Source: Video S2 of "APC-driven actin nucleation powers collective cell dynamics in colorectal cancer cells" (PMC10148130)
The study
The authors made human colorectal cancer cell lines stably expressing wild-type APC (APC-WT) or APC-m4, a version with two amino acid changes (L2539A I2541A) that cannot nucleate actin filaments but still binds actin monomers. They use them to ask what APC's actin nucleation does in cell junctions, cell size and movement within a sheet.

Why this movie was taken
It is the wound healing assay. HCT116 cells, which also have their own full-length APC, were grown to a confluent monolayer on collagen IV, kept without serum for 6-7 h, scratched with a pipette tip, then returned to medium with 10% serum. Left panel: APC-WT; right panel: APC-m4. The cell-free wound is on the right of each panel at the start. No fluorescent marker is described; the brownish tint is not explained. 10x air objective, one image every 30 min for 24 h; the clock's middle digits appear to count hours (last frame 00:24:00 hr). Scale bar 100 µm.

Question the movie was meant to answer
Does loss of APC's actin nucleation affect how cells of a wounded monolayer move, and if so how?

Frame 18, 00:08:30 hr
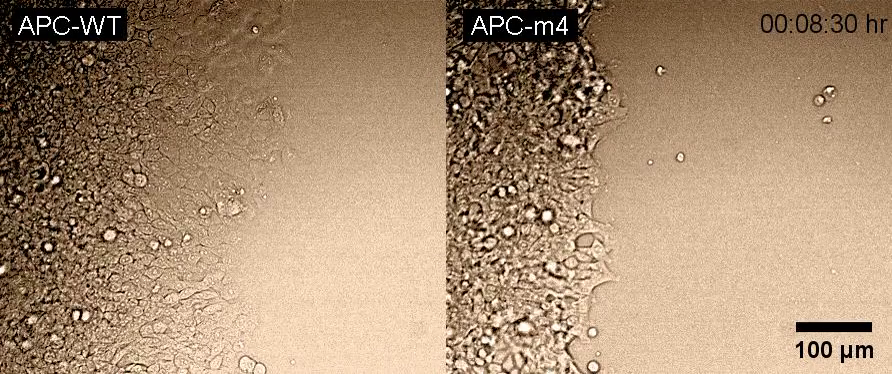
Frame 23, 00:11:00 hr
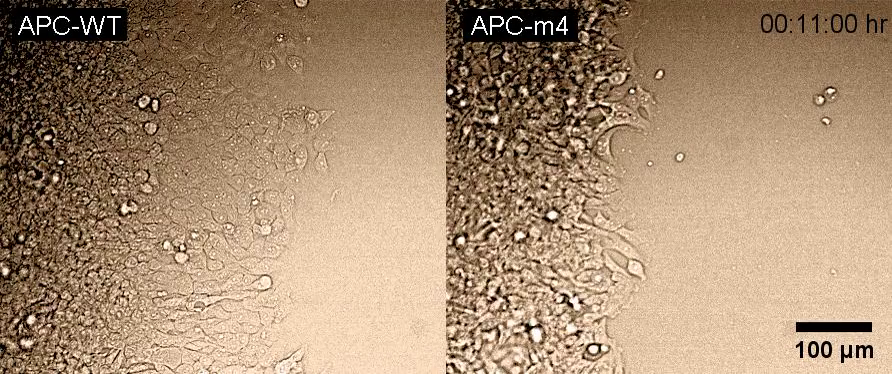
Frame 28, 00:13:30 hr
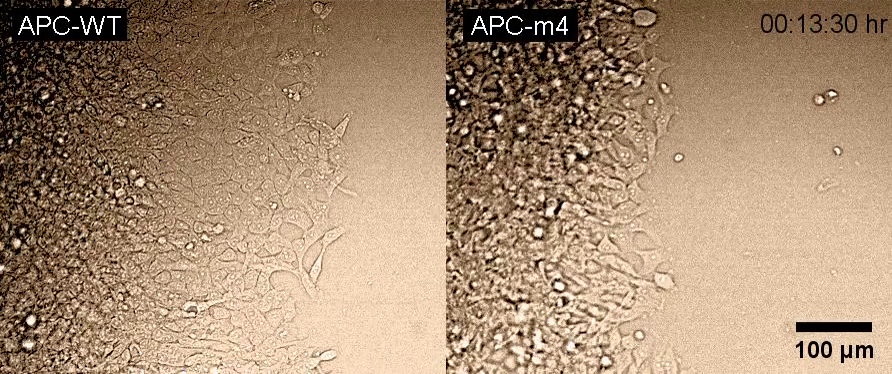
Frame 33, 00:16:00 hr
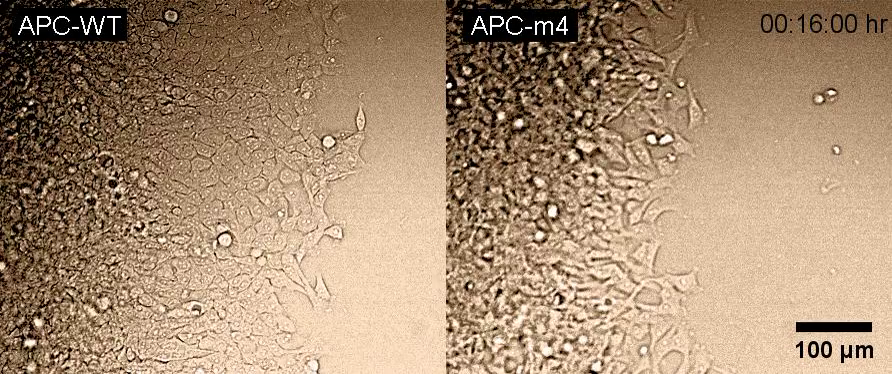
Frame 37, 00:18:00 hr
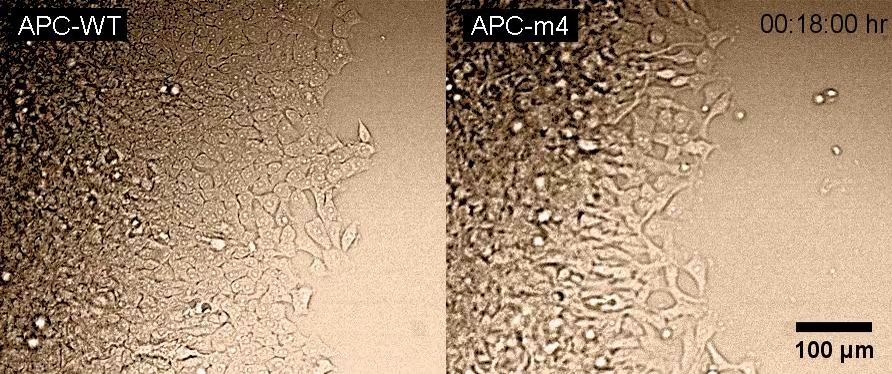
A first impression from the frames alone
APC-m4 pockets seem to follow a repeated cycle: opening behind leaders, rounding, then rupture of the outer rim. Seen: a small gap at 8:00 h widens by 9:30 h and opens to the wound as its bridging cells become spindles. Late in the movie, rounded pockets bordered by narrow cells form again, and several have lost their outer rim by 24:00 h. Inference: pocket rupture may itself create the bays and isolated leaders that make this front ragged. The rounded rims suggest tension within the bounding cells. WT also opens pockets, but its followers more often fill them. A difference in the fate of pockets, rather than their formation, would be a more specific phenotype than general loss of cohesion.

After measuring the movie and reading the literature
Edge pockets break in mutant and control alike
Small bare pockets do open at the edge of the mutant cell sheet, but of 11 with a clear end 5 broke open and 6 were filled in, and of 4 in the control sheet 2 broke and 2 filled, so this one movie gives no sign that pocket fate differs between them, though it is too small to rule a difference out.

This movie cannot test replication, blind scoring, matched front speed or tension, and its 15 pockets with a clear end are too few to show that two lines are equal. What it can show is whether rupture is peculiar to the mutant. It is not.

As a scratched sheet moves out, its front advances unevenly and small bare spaces appear among the cells. The first reader proposed that in APC-m4 cells these pockets open, round up and rupture in a repeated cycle, and that their fate marks the mutant.

The pockets are real: the larger ones have the fine noise of bare wound, although some measured points do not, and the field does not drift. But the first example was misread. It grows to about 840 square microns by 9:30 h and is then covered by a flat cell; a slit beside it is later filled too. The late ruptures are sound. One outer pocket grows from about 530 to 1570 square microns in an hour and is open half an hour later. In all, 5 of 11 mutant pockets broke and 6 filled, including a deep one enclosed for over five hours.

In the wild-type panel a pocket's outer cell stretches to a thread and retracts at 15:30-16:00 h, leaving a bay between tip cells. A second breaks and frees a group of cells. Two others fill. That is 2 of 4 against 5 of 11, p = 1.0, with wide intervals.

Position is a weaker guide than I first thought. All 7 ruptures had a single-cell rim facing the wound, but 3 such pockets filled; 5 deeper ones all filled. The corrected p is 0.026, down from an earlier 0.007, and 0.18 in the mutant alone. The test was chosen after looking and is partly built in, since only outermost pockets can open to the wound.

No cycle is seen. Events lie at different places, and some pockets form when cells bridge a bay. Bays are already there by 6:00-7:30 h, before the first visible pocket, so rupture is not needed to start them. Tension in rims is inferred from stretching and retraction only.

The source paper, the nearest work I opened, reports mutant detachment and weaker junctions without scoring pockets, and its Fig S2A shows pockets in both SW480 lines. Modelled monolayer holes also grow or heal. What remains new is a small fate count, which gives no support to a mutant-specific fate.

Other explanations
1) m4-specific pocket fate (first reader). For: the m4 front keeps more visible pockets late, and the paper reports weaker m4 junctions. Against: 2 of 4 WT pockets rupture, 6 of 11 m4 pockets fill, p = 1.0. Intervals are too wide to exclude a real difference. About 10%.
2) Pocket rupture is the main source of bays and isolated leaders. For: single cases, including WT f32-34 and f41-43. Against: bays at f13-16 precede the first visible pocket, and bays also become pockets. A contribution is seen; as main cause about 10%.
3) Pockets are thin unseen lamellae. For: noise ratios of 1.5-3.5 at some points, and the first pocket was covered by a lamella. Against: sharp rims and wound-like noise in the larger ones. About 7% as a general account.
4) Detection bias: early WT cells are flat and low in contrast, so WT pockets before about f25 may be missed. Likely affects counts per line; it cannot remove the WT ruptures.
5) Starting state: m4 has holes behind a thick, folded edge at 0 h. Not controlled; could change pocket number.

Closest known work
Nearest: PMC10148130 (source, opened): same movie, reports detachment and weaker junctions; differs in not scoring pockets. PMC13469578 (opened, passages): simulation in which monolayer holes nucleate, grow, shrink and heal, with rim alignment opposing closure; same two fates, differs in no wound front and no APC. PMC5862898 (opened, passages): 4T1 cells held by E-cadherin-dependent tethers; same stretched connections, differs in sparse culture and no pocket fate. Abstracts only: PMC6110746 (followers' stress elects leaders); PMC4510701 and PMC4309897 (gap closure by crawling and actin cable). What is left as new is only a small fate count for pockets in these two lines. No paper scoring this was found, in 5 searches of openly licensed titles and abstracts.

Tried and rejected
Automatic texture segmentation: missed visible m4 pockets and labelled smooth WT cells. Edge-based cores: areas undershoot, and 'open' can come early where a rim is faint (m4 f30); used only to support open/closed and noise. Radial outlines: used for areas of cleanly bounded pockets only; invalid in open or invaded ones. Roundness not reported, outlines too rough. Pocket number per front length between lines not compared (WT contrast, one field each). First position score of p = 0.007 withdrawn after one pocket was found misplaced.

